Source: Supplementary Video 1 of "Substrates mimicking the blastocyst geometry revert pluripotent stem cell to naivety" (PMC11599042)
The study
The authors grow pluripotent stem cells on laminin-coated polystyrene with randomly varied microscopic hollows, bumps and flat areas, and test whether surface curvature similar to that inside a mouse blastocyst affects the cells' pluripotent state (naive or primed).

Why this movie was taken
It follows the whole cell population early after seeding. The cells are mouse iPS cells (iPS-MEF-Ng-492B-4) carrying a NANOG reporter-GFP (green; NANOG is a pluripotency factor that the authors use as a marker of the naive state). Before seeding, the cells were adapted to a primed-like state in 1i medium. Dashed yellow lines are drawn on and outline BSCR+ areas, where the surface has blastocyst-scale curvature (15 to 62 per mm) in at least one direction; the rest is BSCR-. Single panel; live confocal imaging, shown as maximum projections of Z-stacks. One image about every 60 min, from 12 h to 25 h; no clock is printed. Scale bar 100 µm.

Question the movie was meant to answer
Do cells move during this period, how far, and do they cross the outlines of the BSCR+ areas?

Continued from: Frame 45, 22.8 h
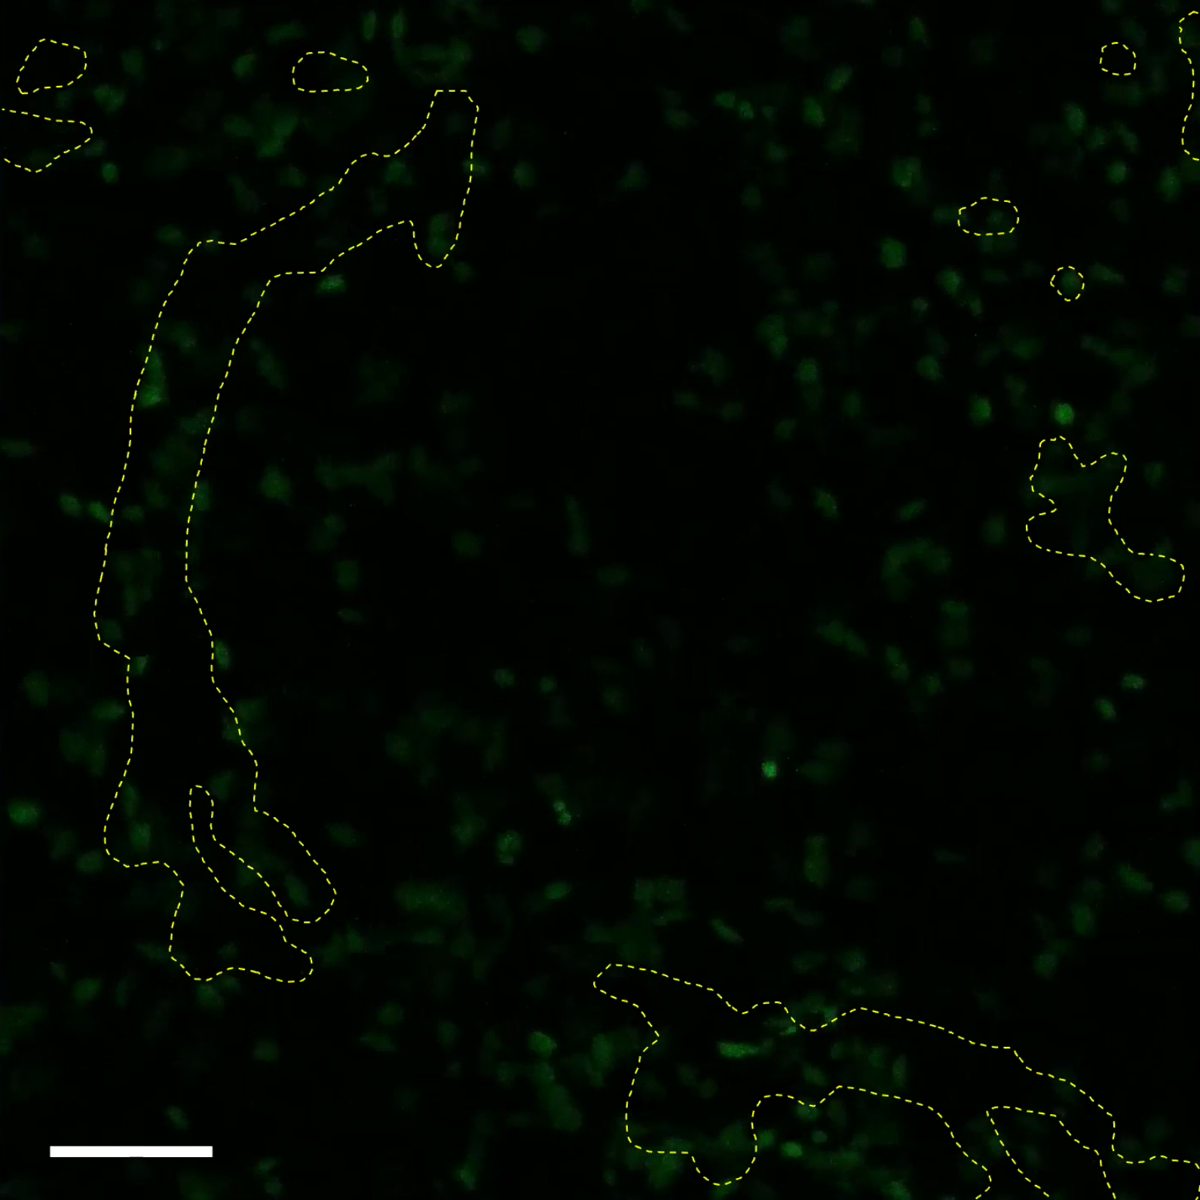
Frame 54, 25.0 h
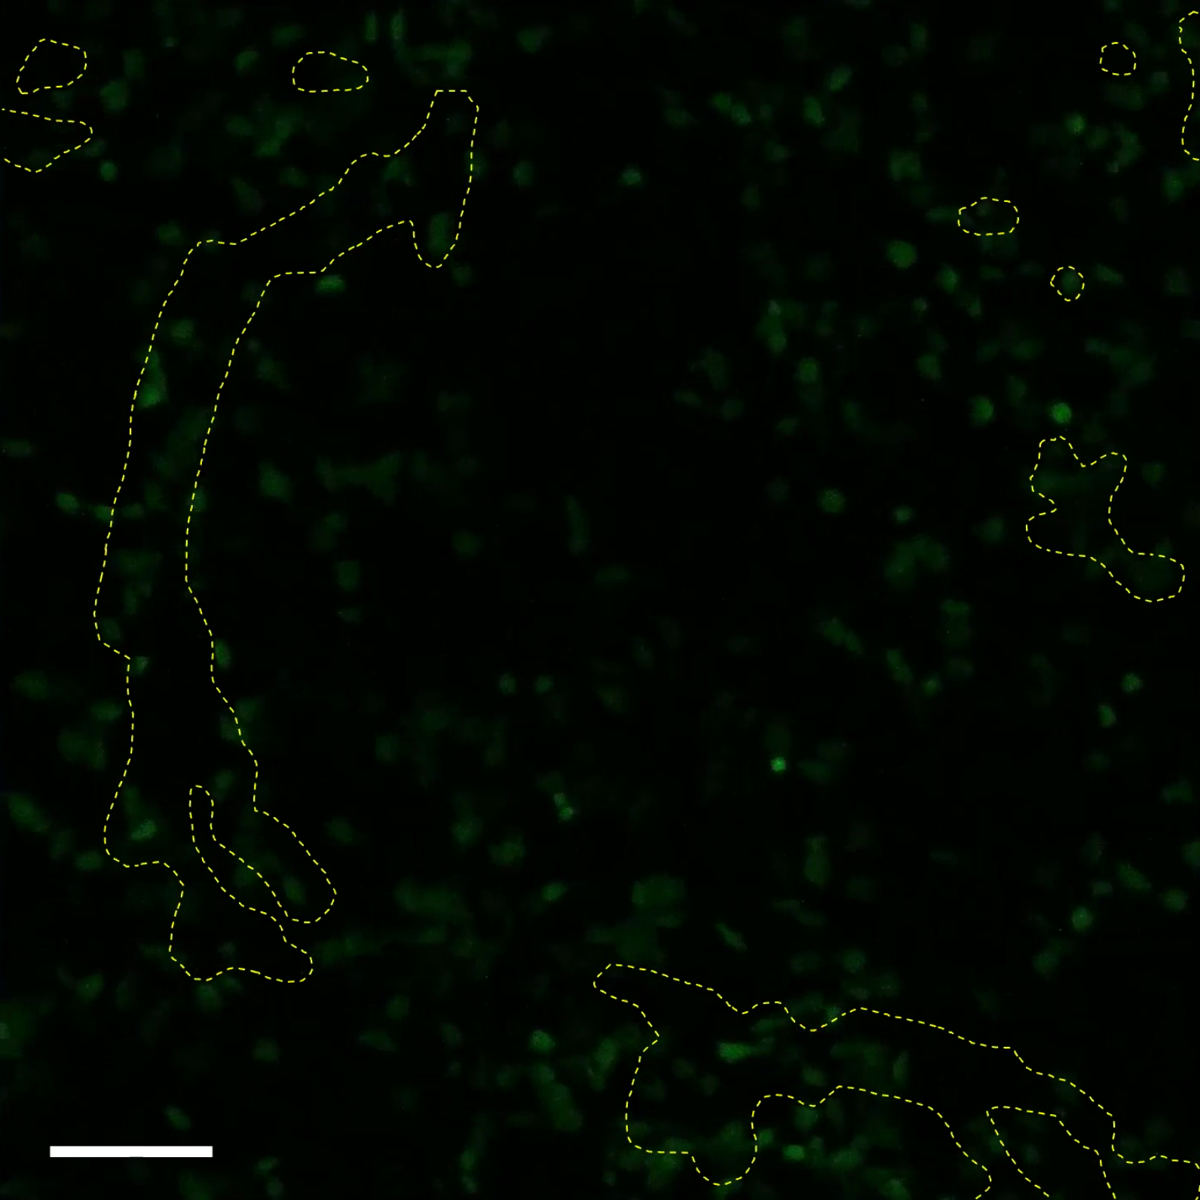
Most cells remain anchored, and the recording ends with the population still jostling locally. The bright cell above the branched patch moves only 1 to 2 µm, while a more mobile cell in the upper right shifts about 7 µm. A cell just outside the long BSCR+ band dims and may reach over its outline, but its body does not clearly cross.

The cell that contracted abruptly stays bright, compact and undivided for more than two hours, drifting about 6 µm. Duration alone does not settle its fate, since the cell near the top stayed compact through three successive images before it split. But this body is smaller, about 7 to 8 µm against 10 to 12 µm for that rounded cell, which leans toward apoptotic shrinkage over mitotic delay. The bilobed cell becomes a single dim, irregular body: either it did not complete division, or its daughters flattened against each other. The older compact pair still has not spread.

More cells round up. One low in the long BSCR+ band is compact and brighter at 24.0 h and elongated by 25.0 h, possibly dividing. In BSCR- areas, cells to the right of the band's upper end, near the top right and at the lower right also become more compact and brighter; the lower-right cell shrinks from about 15 to 11 µm while its total signal hardly changes. Rounding can therefore explain such brightening without raised NANOG activity. Most cells probably experienced fairly constant local curvature over these 13 hours.

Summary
These mouse iPS cells behave as an anchored population. Integrins probably hold them to laminin while actomyosin keeps reshaping their edges. At 12 h they are dispersed and mostly dim for the NANOG reporter, consistent with primed-like adaptation. Visible cells are already denser in BSCR+ areas (about 9 against 5 per 10,000 µm²), partly because the BSCR- centre is sparse. Through 25 h most jostle around fixed positions: the bright cell above the branched BSCR+ patch drifts only about 6 µm net.

Some probably divide in place, in both kinds of area. The clearest case, near the top, is compact and bright from 17.2 h and splits by 20.3 h. Others become pairs by 14.9 h beside the branched patch, left of the long band and inside it. An upper-right cell rounds and splits by 18.1 h, then its pair closes into one round outline by 22.8 h; sisters packing tightly would still fit division.

By 22.8 h some neighbours form continuous groups, while a few bodies stay compact and may be dying. Total reporter signal rises by roughly a fifth in both BSCR+ and BSCR- areas, with no clear difference in the trend. Growth, division or reporter activity could cause this.

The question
Cells move, but mostly little. Among about 240 bodies that could be followed from 12.0 to 25.0 h, the median net shift is about 5 µm and nine in ten end within about 13 µm of their start. The most mobile go about 15 to 20 µm: one by 13.7 h, and an elongated cell right of the long band that covers about 18 µm by 18.1 h before joining its neighbour.

No cell was seen to travel from well inside a BSCR+ area to well outside, or the reverse. Short border changes do occur. At the upper lobe of the long band, a straddling cell gives way to two bodies, one of which lies wholly outside by 15.9 h and about 13 µm out at 25.0 h. Another border cell near the band's upper bend behaves similarly. At the notch of the lower BSCR+ region, a cell on the line is about 6 µm outside by 21.6 h. One member of the doublet beside the long band reaches the outline but does not clearly cross.

The movie answers this partly. Stability is clear for the brighter cells, but hourly sampling, dim or reporter-negative cells and uncertain identities could hide crossings, and projection omits movement in depth along slopes.

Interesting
1. Loose neighbours become continuous groups below and left of the branched patch and to the right of the long band (compare 15.9 and 22.8 h). The first contains the products of two probable divisions; the second forms as separate cells approach. Early E-cadherin cohesion could be building colonies, some of them partly clonal. Fairly sure of the grouping, unsure of the cause. Test with a membrane marker, E-cadherin imaging or blocking, and lineage tracing.

2. Some cells may be dying. A bright cell in the upper-left BSCR+ patch shrinks by 13.7 h and is gone by 15.9 h, a compact pair in the lower centre persists unspread from 18.1 to 25.0 h, and a nearby cell stays contracted from 22.8 h. Confidence is moderate for the cell that vanished, though it may have detached, and low to moderate for the others. If curvature influenced survival, it could bias population-level reporter comparisons. Test with a histone reporter and live caspase-3/7 and annexin V dyes.

3. Cells straddling an outline seem to divide with one daughter on each side. Such sisters would be natural matched pairs for asking whether curvature alone changes NANOG. Moderately sure of the two-body outcome, less of the division. Test by tracking sister pairs with a nuclear marker and comparing a destabilised reporter between them.

4. The bright cell above the branched patch stays bright for 13 h with no obvious division. It may hold a stable NANOG-high state or cycle slowly, but long-lived GFP could outlast NANOG. Fairly sure of the persistence, not its meaning. Test with a destabilised reporter, a FUCCI cell-cycle sensor and endpoint NANOG staining.

